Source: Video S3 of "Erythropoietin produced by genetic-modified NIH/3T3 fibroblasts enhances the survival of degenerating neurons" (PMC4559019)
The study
The authors made a mouse NIH/3T3 fibroblast line engineered to overexpress erythropoietin (EPO), called EPO-3T3-EGFP, and test the medium it conditions on PC12-INT-EGFP cells, a cultured model of neurodegeneration in which overexpressed α-internexin, a neuronal intermediate filament protein, accumulates abnormally.

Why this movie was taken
It is the EPO-3T3-EGFP conditioned medium condition (50% v/v, mixed with fresh PC12 medium); companion movies show 3T3 medium, 3T3-EGFP medium, recombinant human EPO and vehicle. PC12-INT-EGFP cells were given NGF for 6 days to induce neuronal differentiation before treatment. The fibroblasts themselves are not filmed. Single panel: bright field (grey) merged with green fluorescence, which reports the α-internexin-EGFP fusion protein. The paper states one image every 20 min for 48 h, played at 10 images/s; the file has 170 frames, more than this predicts, so exact timing is unsure. No clock or scale bar is visible in the frames shown.

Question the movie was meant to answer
In this medium, do cell morphology and the distribution of green α-internexin-EGFP change over time, and if so how and where in the cells?

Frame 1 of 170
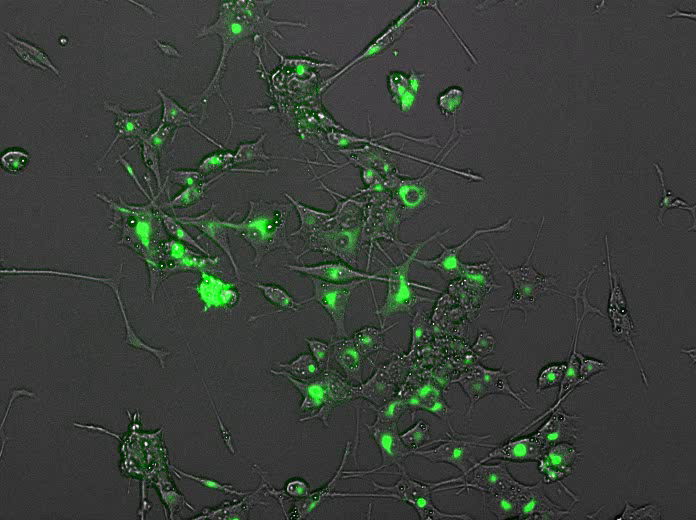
These are PC12 cells, a rat adrenal chromaffin tumour line that NGF, acting through its receptor TrkA, turns into neuron-like cells with neurites. Neurons normally assemble α-internexin with other neurofilament proteins into filaments that are carried along microtubules into the neurites, where they support the process. Here the fusion protein is overexpressed, and in this model the excess accumulates abnormally. The experiment asks whether medium from EPO-secreting fibroblasts changes that accumulation or the cells' shape. EPO is known to activate JAK2, STAT5 and PI3K-Akt survival signalling, but the medium also carries other fibroblast products, so this movie alone cannot credit EPO.

At the start, the cells are already differentiated: many are spindle-shaped or multipolar, with neurites reaching neighbours or open substrate, while others sit in crowded clumps. α-Internexin-EGFP is concentrated in cell bodies, often as one compact mass, probably a juxtanuclear inclusion. One cell instead carries it as a ring around a dark oval, probably the nucleus. Most neurites are dim, though a few cells show signal spreading into the base of a process. Levels vary widely between cells. One intensely fluorescent, ragged, rounded cell or cluster has no clear neurites; a stressed cell and a contracted, motile one would look alike in a single frame.

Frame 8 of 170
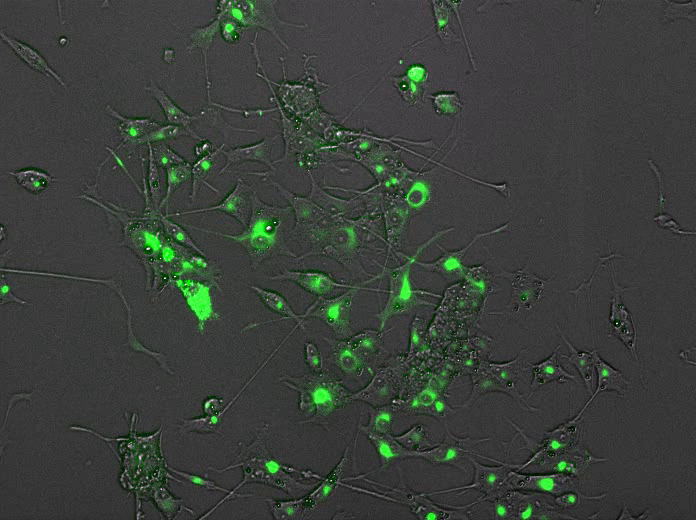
The inclusions largely stay in the cell bodies and travel with them while the cells remodel. One cell leaves the crowded upper clump and joins the large multipolar cell above it, carrying its compact α-internexin-EGFP mass. Another crawls away from the lower cluster, drawing out a long, straight trailing process that stays dim. Actomyosin and microtubules probably drive this movement, with the dense fusion protein as passive cargo.

The vacuolated central cell thins its broad process, and its α-internexin-EGFP gathers beside and around the nucleus, so this neurite lost signal. The ring-bearing cell keeps its pattern. In one rounded upper cell, separate patches become a single bright mass, through coalescence or simply rotation.

The intensely fluorescent, ragged cell elongates at once and keeps changing shape, so it is alive and contractile rather than degenerating. No general shift of α-internexin into neurites is visible yet, and none of this can be credited to the medium.

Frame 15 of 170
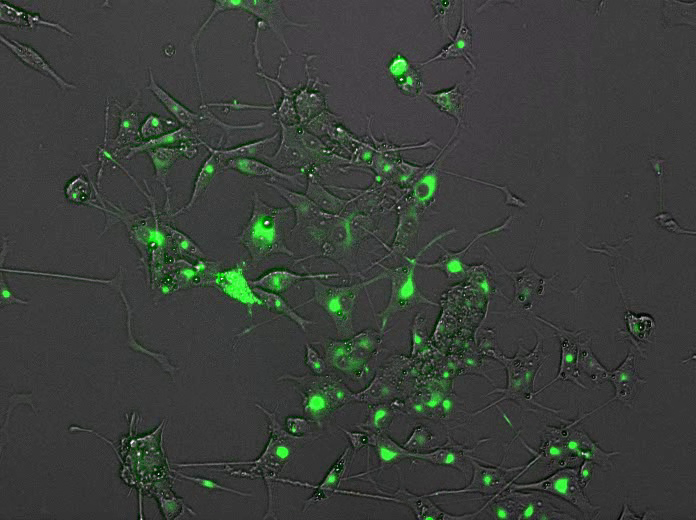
The cells are still migrating and rearranging their contacts, and the brightest one is the clearest case. Drawn out to a narrow stalk at the left cluster, it swings across open substrate and meets two spindle-shaped cells. This directed movement shows it is alive and motile despite its heavy α-internexin-EGFP load, so that load does not block crawling.

Neurite contacts also prove temporary. The long, dim trailing process I described earlier thins and disappears within about two frames, through retraction or breakage. By contrast, a long straight process now spans from the lower-left clump to an inclusion-bearing cell.

The vacuolated central cell pulls in its side processes, and its α-internexin condenses into a broader mass over the nuclear region. The ring-bearing cell's ring becomes oval and uneven, probably as the nucleus tilts or the cell stretches. At the far right, one cell rounds up; division, detachment and early death are all possible. Inclusions otherwise persist in cell bodies, with no general shift into neurites.

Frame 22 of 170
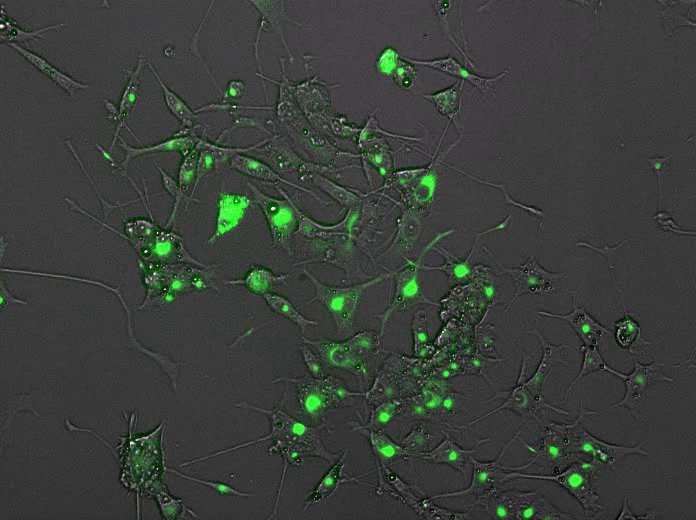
The cells keep trading contacts while most α-internexin stays in the cell bodies. The brightest cell backs off from its two spindle-shaped neighbours, touches one of them again for a couple of frames, then swings up on a stalk from the left cluster and pulls free, ending on open substrate beside the vacuolated cell with a tapered tail. Its alternation of contraction and elongation fits actomyosin-driven crawling, so its contacts are brief rather than stable neuronal connections.

The spindle-shaped neighbour it touches rounds up within a frame or two and stays round, keeping thin side processes and a diffuse, speckled α-internexin signal. Mitotic rounding is possible, because phosphorylation disassembles many intermediate filaments in mitosis, but simple retraction or stress would look similar; no division is visible.

One neurite is an exception to the somatic pattern: the upward process of an inclusion-bearing central cell, below the ring-bearing cell, begins to brighten although its soma stays put. A small cell leaves the upper-left group carrying its compact inclusion and rounds up by a long process. In the vacuolated cell, α-internexin rounds into a tighter mass. The far-right rounded cell remains attached and undivided.

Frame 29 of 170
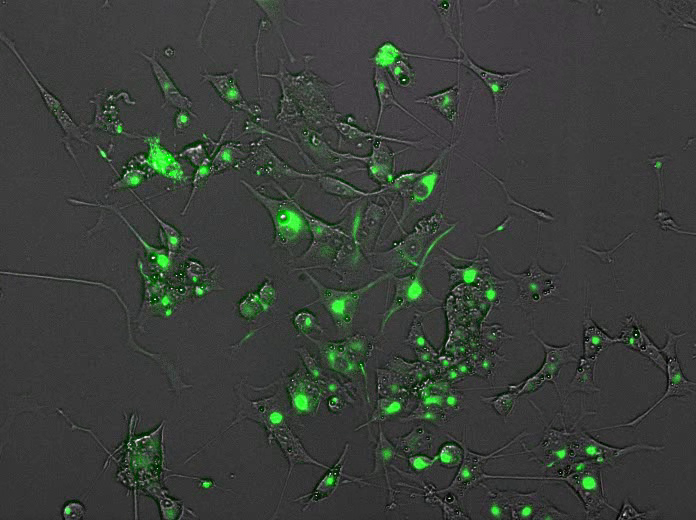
Some of these cells are still cycling, although NGF usually pushes PC12 cells out of the cell cycle. Below the lower crowded cluster, one cell rounds around its large compact inclusion, contorts into a bilobed, blebbing shape, and within a frame becomes two separating bodies. The inclusion stays bright and compact through the rounding and is split between them, unequally; the dimmer body respreads at once. This aggregate was therefore probably partitioned at cytokinesis rather than dissolved. The speckled rounded cell in open substrate passes through the same contorted stage and settles as two adjoining round bodies, both with diffuse α-internexin-EGFP. Cytokinesis is probable there too, but neither body has respread, so death with blebbing is not excluded.

The upward neurite of the inclusion-bearing central cell keeps filling and becomes a continuous bright line while its soma stays in place, so filament transport or spread from the soma is plausible.

The brightest cell detaches its tail, rounds into a ball, then flattens against the upper-left group, whose cells contract into a clump and re-extend. The far-right rounded cell respreads beside its neighbours, arguing against early death. The vacuolated cell keeps its juxtanuclear mass, and elsewhere α-internexin stays mainly somatic.

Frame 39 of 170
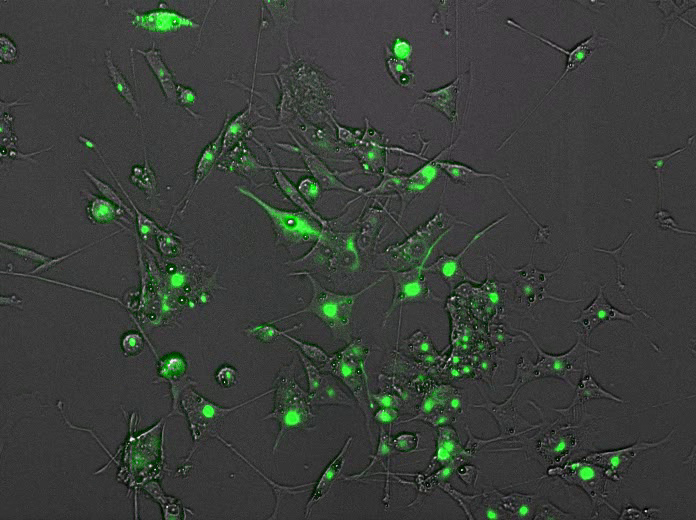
The clearest redistribution of α-internexin in this interval occurs in the vacuolated central cell. It stretches into a spindle, and the protein spreads from its compact juxtanuclear mass through the cell body and along the lengthening process. Because the spread is gradual and accompanies elongation, part of the mass is probably a deformable, exchangeable pool rather than a solid aggregate, though a thicker process would also look brighter. In its neighbour, a straight α-internexin streak bends into an arc beside the nucleus, as a filament bundle might. The filled upward neurite of the inclusion-bearing cell to their right begins to dim.

The lower cluster shows that compact inclusions can survive mitosis. One cell rounds with its inclusion still a discrete mass, then cleaves into two stacked bodies that each keep a bright compact share. Beside the pair formed earlier, another inclusion-bearing cell contorts and becomes two bodies, probably also by division.

The upper-right multipolar cell migrates away with its inclusion in the body, and an inclusion-bearing cell above the crowded column extends a long neurite. The brightest cell crawls clear of the upper-left group. The two speckled bodies stay round and press together so closely that they look like one; neither has respread, so their fate is open. Another inclusion-bearing cell rounds up among the central cells.

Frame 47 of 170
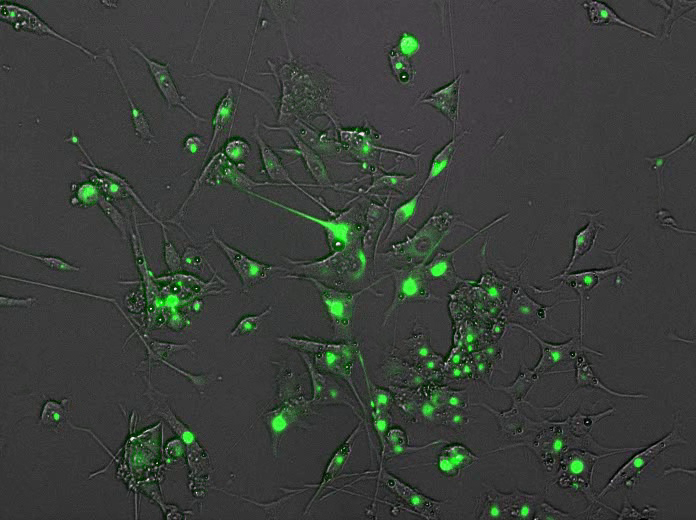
The ring-bearing cell divides, this time convincingly, and its perinuclear α-internexin disperses to do so. The ring persists as an oval round the nucleus until the last frame before rounding. The cell then becomes a ball filled almost evenly with the fusion protein, pinches in the middle, splits into two round bodies, and both elongate into bright spindles, all within about an hour. Mitotic phosphorylation probably loosened its filaments, which were shared between daughters; this cell had escaped NGF's cell-cycle arrest. The compact inclusions that divided earlier did not disperse, so the ring is probably a looser filament network.

The vacuolated cell moves its body toward the arc-bearing neighbour and pays out a long, straight trailing process. α-Internexin lines this process and fills its wedge-shaped base, extending the earlier redistribution, though the process is narrowing as the body pulls away.

A small cell stays tethered to the multipolar cell below. The tether then parts, leaving a bright-tipped stump that the multipolar cell resorbs, so retraction can return α-internexin to the soma.

The rounded cell among the central cells slips past the vacuolated cell's process and respreads undivided, so its rounding was not division. The brightest cell leaves the field. Elsewhere, inclusions remain somatic.

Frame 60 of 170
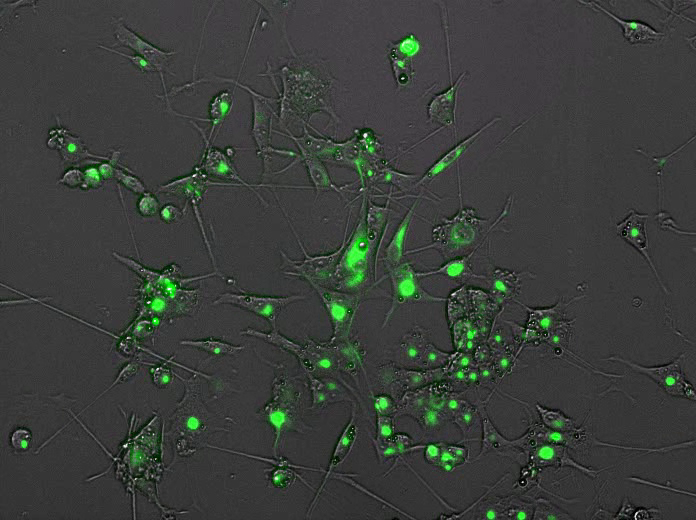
The vacuolated cell loses its long, α-internexin-lined process within a few frames, and the protein gathers in its cell body. Retraction is more likely than breakage, since no obvious fluorescent fragment is left along its path. So the earlier spread was reversible and tied to cell shape, not a lasting shift into a neurite. The body then elongates against the arc-bearing neighbour, whose arc thickens into patches, though overlap of the two cells makes ownership of the signal uncertain.

The two daughters stay alive and stretch into slimmer spindles, with α-internexin drawn out along the body rather than rebuilt as the parent's ring or a round inclusion. Aligned filaments are one possible explanation. A large, dim neighbour below them, with faint α-internexin round its nucleus, contracts and frays at its edge but keeps that pattern.

To the right of the crowded column, one cell rounds and respreads as separate multipolar cells draw together into a clump, their compact inclusions intact. Several round cells now line the upper-left group, but no division is clear there. Most inclusions remain somatic.

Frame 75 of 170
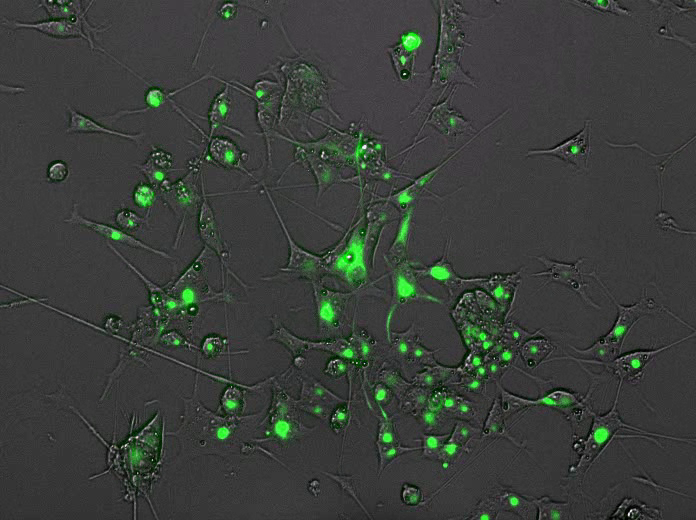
Α-Internexin again enters a neurite without its cell body moving away, now in a growing process, which strengthens the case for transport. The inclusion-bearing cell just below the two daughters, whose upward neurite filled and dimmed earlier, extends a curved lower process that becomes brighter over most of the interval, and its rounded mass becomes angular as another fluorescent process lengthens sideways. Filament transport along microtubules or spread from a loosened inclusion could supply the protein; newly made protein is also possible.

The upper daughter does the reverse: its signal contracts into a compact mass at the lower end while a long, thin process remains, so its spread along the body was only temporary.

In the vacuolated and arc-bearing pair, the fluorescence surrounds a dimmer oval, probably a nucleus. The large dim neighbour below the daughters draws in, rounds up blebbing against the upper daughter, and I then lose it.

Inclusion-bearing cells elsewhere migrate, trail dim processes and round up, while the lower-right clump loosens. Their inclusions mostly remain somatic, so redistribution is selective rather than general.

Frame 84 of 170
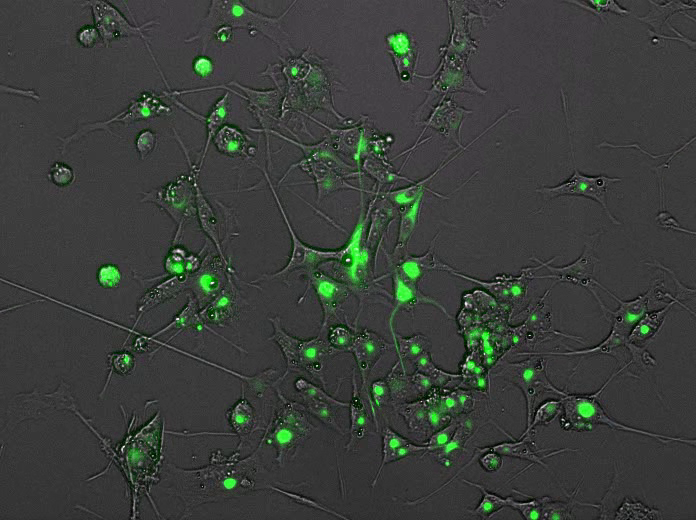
Α-Internexin follows the growing neurite farther, strengthening the case for entry into a process. The cell below the two daughters lengthens its curved process toward the lower group; the fluorescent part becomes thinner but reaches farther, while a bright mass stays in the soma. Transport of filaments or smaller assemblies along microtubules is plausible, although stretching of protein already there could contribute. A neighbour carries its intact inclusion up against this soma, so the two adjoining masses belong to separate cells.

The lower daughter slides alongside the upper one. In the vacuolated and arc-bearing pair, α-internexin narrows into a streak along the long axis, again tracking cell shape.

On the left, a speckled round cell respreads briefly beside a spindle-shaped cell, then rounds again without dividing; rounding can therefore reflect changing adhesion or contractility. Another rounded cell leaves its neurite contacts. The bright upper cell becomes lobed and patchy, possibly through blebbing or early death, with no division visible. Most inclusions remain somatic.

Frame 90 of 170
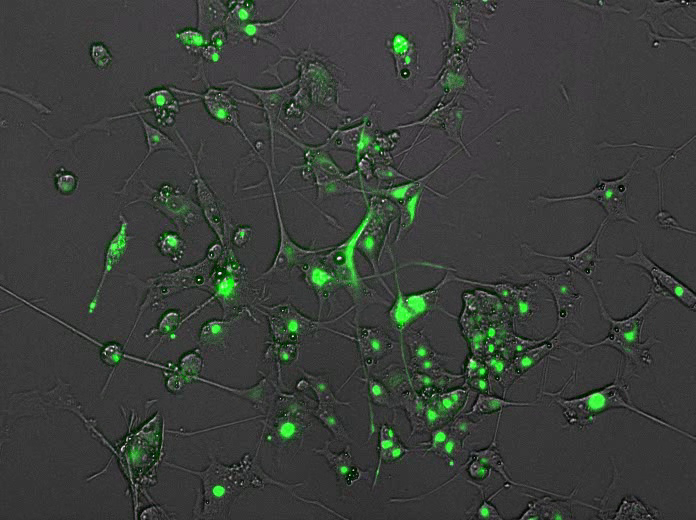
The speckled round cell on the left becomes a spindle, with α-internexin-EGFP along its body and at the swollen end of a thin tail. It spreads irregularly, compacts, then elongates without dividing, so its rounding was reversible shape change rather than mitosis or death. The protein again follows cell shape.

The long neurite crossing toward the left cluster behaves like a cable under tension. It is drawn up toward the cluster as a large round cell arrives, its α-internexin spreading out, then straightens within a few frames. What is probably the same cell slips back onto it, contorts with blebbing lobes and becomes two touching bodies, the sequence seen in the earlier lower-cluster division, so mitosis is likely. Adhesion and actomyosin contraction probably supply the pull.

Below the daughters, the two adjoining somata move down and press together. The neurite is straighter, thinner and dimmer, but its faint fluorescence now reaches the lower clump, so the same protein may simply have been stretched farther. In the vacuolated and arc-bearing pair, the streak becomes a smooth, narrow band, as aligned filaments might. Compact somatic inclusions remain the rule.

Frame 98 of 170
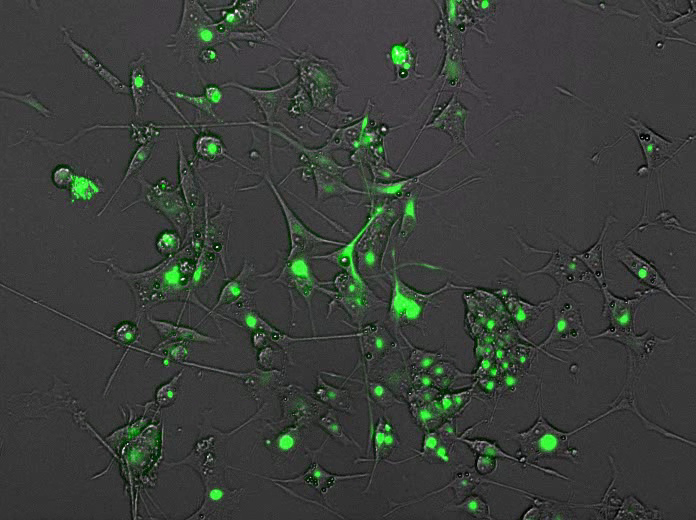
At least one more left-hand cell completes what looks like division. The two bodies on the crossing neurite stay paired, then separate and respread, both with dim, diffuse α-internexin-EGFP and no compact inclusion. Just above the neurite, a second round cell contorts and is then seen as two dim bodies that flatten side by side; division is possible there too, though close contacts hinder tracking.

The speckled cell's spindle shape was only temporary. It pulls in its α-internexin-lined tail, becomes a ragged ball beside a round neighbour, elongates, rounds smoothly and roughens again, without dividing. Repeated actomyosin contraction and weak adhesion probably drive this cycle, and its fusion protein redistributes each time.

In the upper-left group, one inclusion-bearing cell climbs away from a granular clump that stays on another crossing neurite. The cell may have shed blebbed cytoplasm or parted from a dying neighbour; either way, its inclusion leaves with it. Nearby, a brightly filled round cell has an α-internexin-bearing process beside it, its own or that of a second, overlapping cell.

Below the daughters, the two adjoining masses become one broad mass, through overlap or fusion, and the lower neurite's fluorescence largely disappears, so its filling has reversed. Large inclusions in migrating cells remain somatic, their processes dim.

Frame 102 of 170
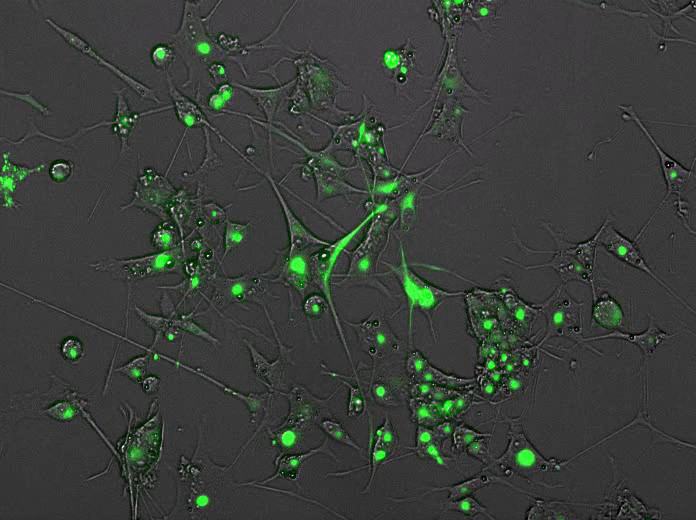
One right-hand multipolar cell disperses its α-internexin as it rounds. The protein sits as a bright crescent beside the nucleus; then, within a single frame, the cell withdraws its broad shape and becomes a large ball filled with dimmer, finely uneven fluorescence. Its total signal changes little while its peak falls by almost half, so the protein spreads out rather than being lost. The ring-bearing cell also filled evenly before it divided, so mitotic filament disassembly is plausible, but detachment or stress could also round it and no division has occurred.

In the vacuolated and arc-bearing pair, the band straightens into a long, smooth arc tapering into a lower process, while an inclusion-bearing cell separates from beneath it and rounds. The protein again follows elongation, as aligned filaments would.

Below the daughters, the broad mass briefly resolves into two, favouring overlap over fusion, and fluorescence re-enters a lower process. In the upper-left group, the α-internexin-bearing process proves to be a second cell, which swings around and rounds against its neighbour. The speckled cell elongates, rounds, then crawls away with branched protrusions. Other inclusions stay somatic.

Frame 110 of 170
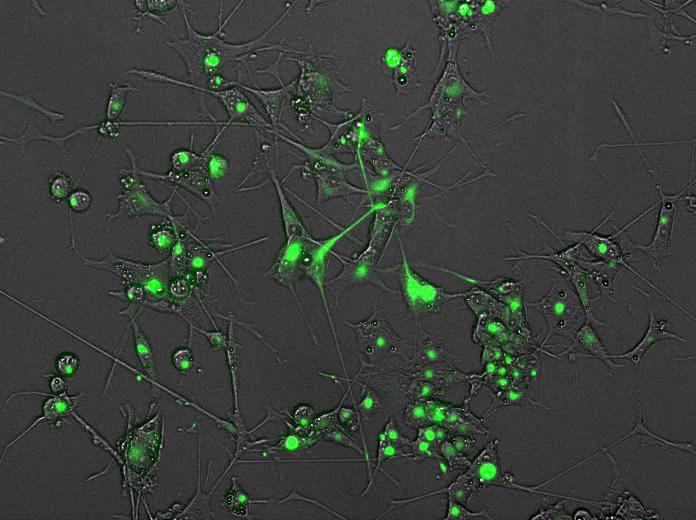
The rounded right-hand cell divides, which supports mitotic dispersal of its perinuclear α-internexin. Two touching round bodies appear in the very next frame, and within about five frames both have respread into elongated cells joined end to end, each with dim, diffuse α-internexin-EGFP rather than a crescent or compact mass. Mitotic filament disassembly followed by sharing between daughters fits best.

In the vacuolated and arc-bearing pair, the long arc shortens into a broad somatic wedge with a thinner straight process, and the lower process dims: the protein flows back as the cell contracts. The cell below the daughters loses its fluorescent lower process again, while its sideways one brightens and reaches toward the crowded column. Above the daughters, a thin process lined with α-internexin is drawn out. Neurite entry is therefore real but local and reversible.

The speckled cell elongates and leaves the field. Two upper-left cells round and migrate down together undivided; elsewhere, compact inclusions mostly stay somatic.

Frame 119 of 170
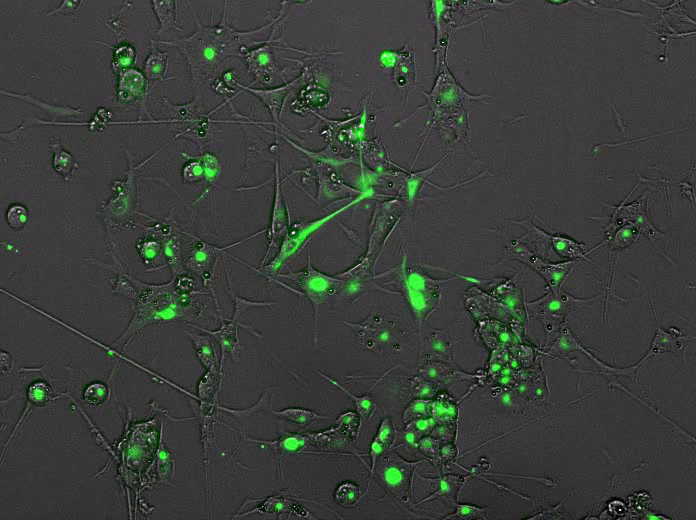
In the vacuolated and arc-bearing pair, the two somata change places, and this shows two forms of α-internexin behaving differently side by side. The inclusion-bearing cell slides under its neighbour and emerges on its other side with a compact, rounded mass. The band-bearing cell elongates, and its somatic wedge is drawn out again into a long band. Aligned, deformable filaments could behave this way, whereas a dense aggregate would mostly ride along; the overlap still makes some signal hard to assign.

Below the daughters, the broad signal resolves into two stacked masses, again favouring overlap over fusion. The sideways process dims along its shaft but keeps a bright tip, so protein remains far from the soma although filling has not continued.

A large inclusion-bearing cell crawls steadily under the lower clump with its inclusion intact. In the upper-left group, two rounded cells press together and a short α-internexin-lined process appears. The lower dim right-hand cell stays diffuse, without a clear inclusion reforming. Somatic inclusions remain the rule.

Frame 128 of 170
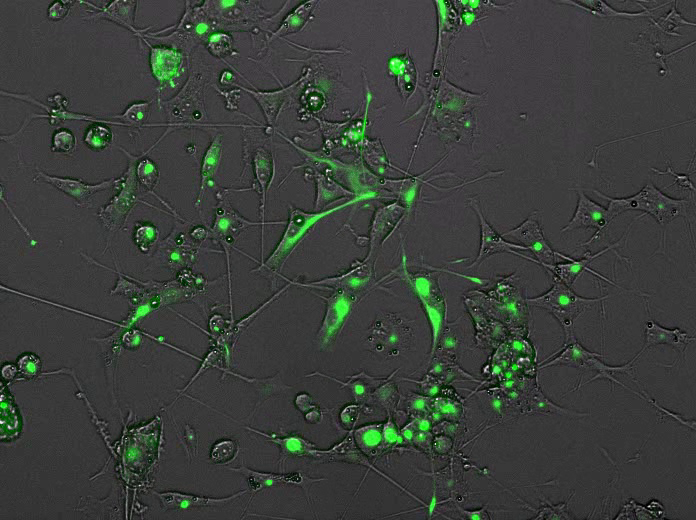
Α-Internexin masses loosen in several elongating cells, so I overstated the contrast between dense aggregates and deformable filaments. The inclusion-bearing cell that slid beneath the band-bearing cell first enters this interval with a rounded mass. It then extends downward, and the protein spreads gradually into that extension as the mass elongates. Below the daughters, the lower mass likewise draws into a tapered process while the upper one stays compact. Some of the protein is probably exchangeable or mechanically deformable.

A spindle-shaped cell beside the lower clump follows another route: it rounds abruptly, loses its small inclusion and becomes two adjoining, dim bodies. Division is likely, consistent with mitotic disassembly, though their respreading is not yet visible.

In the upper-left group, one of the two pressed cells respreads as a spindle filled along its length; a large speckled cell elongates and contracts into a ragged ball. The large migrating inclusion-bearing cell joins the lower clump, its inclusion intact. Redistribution therefore still varies from cell to cell.

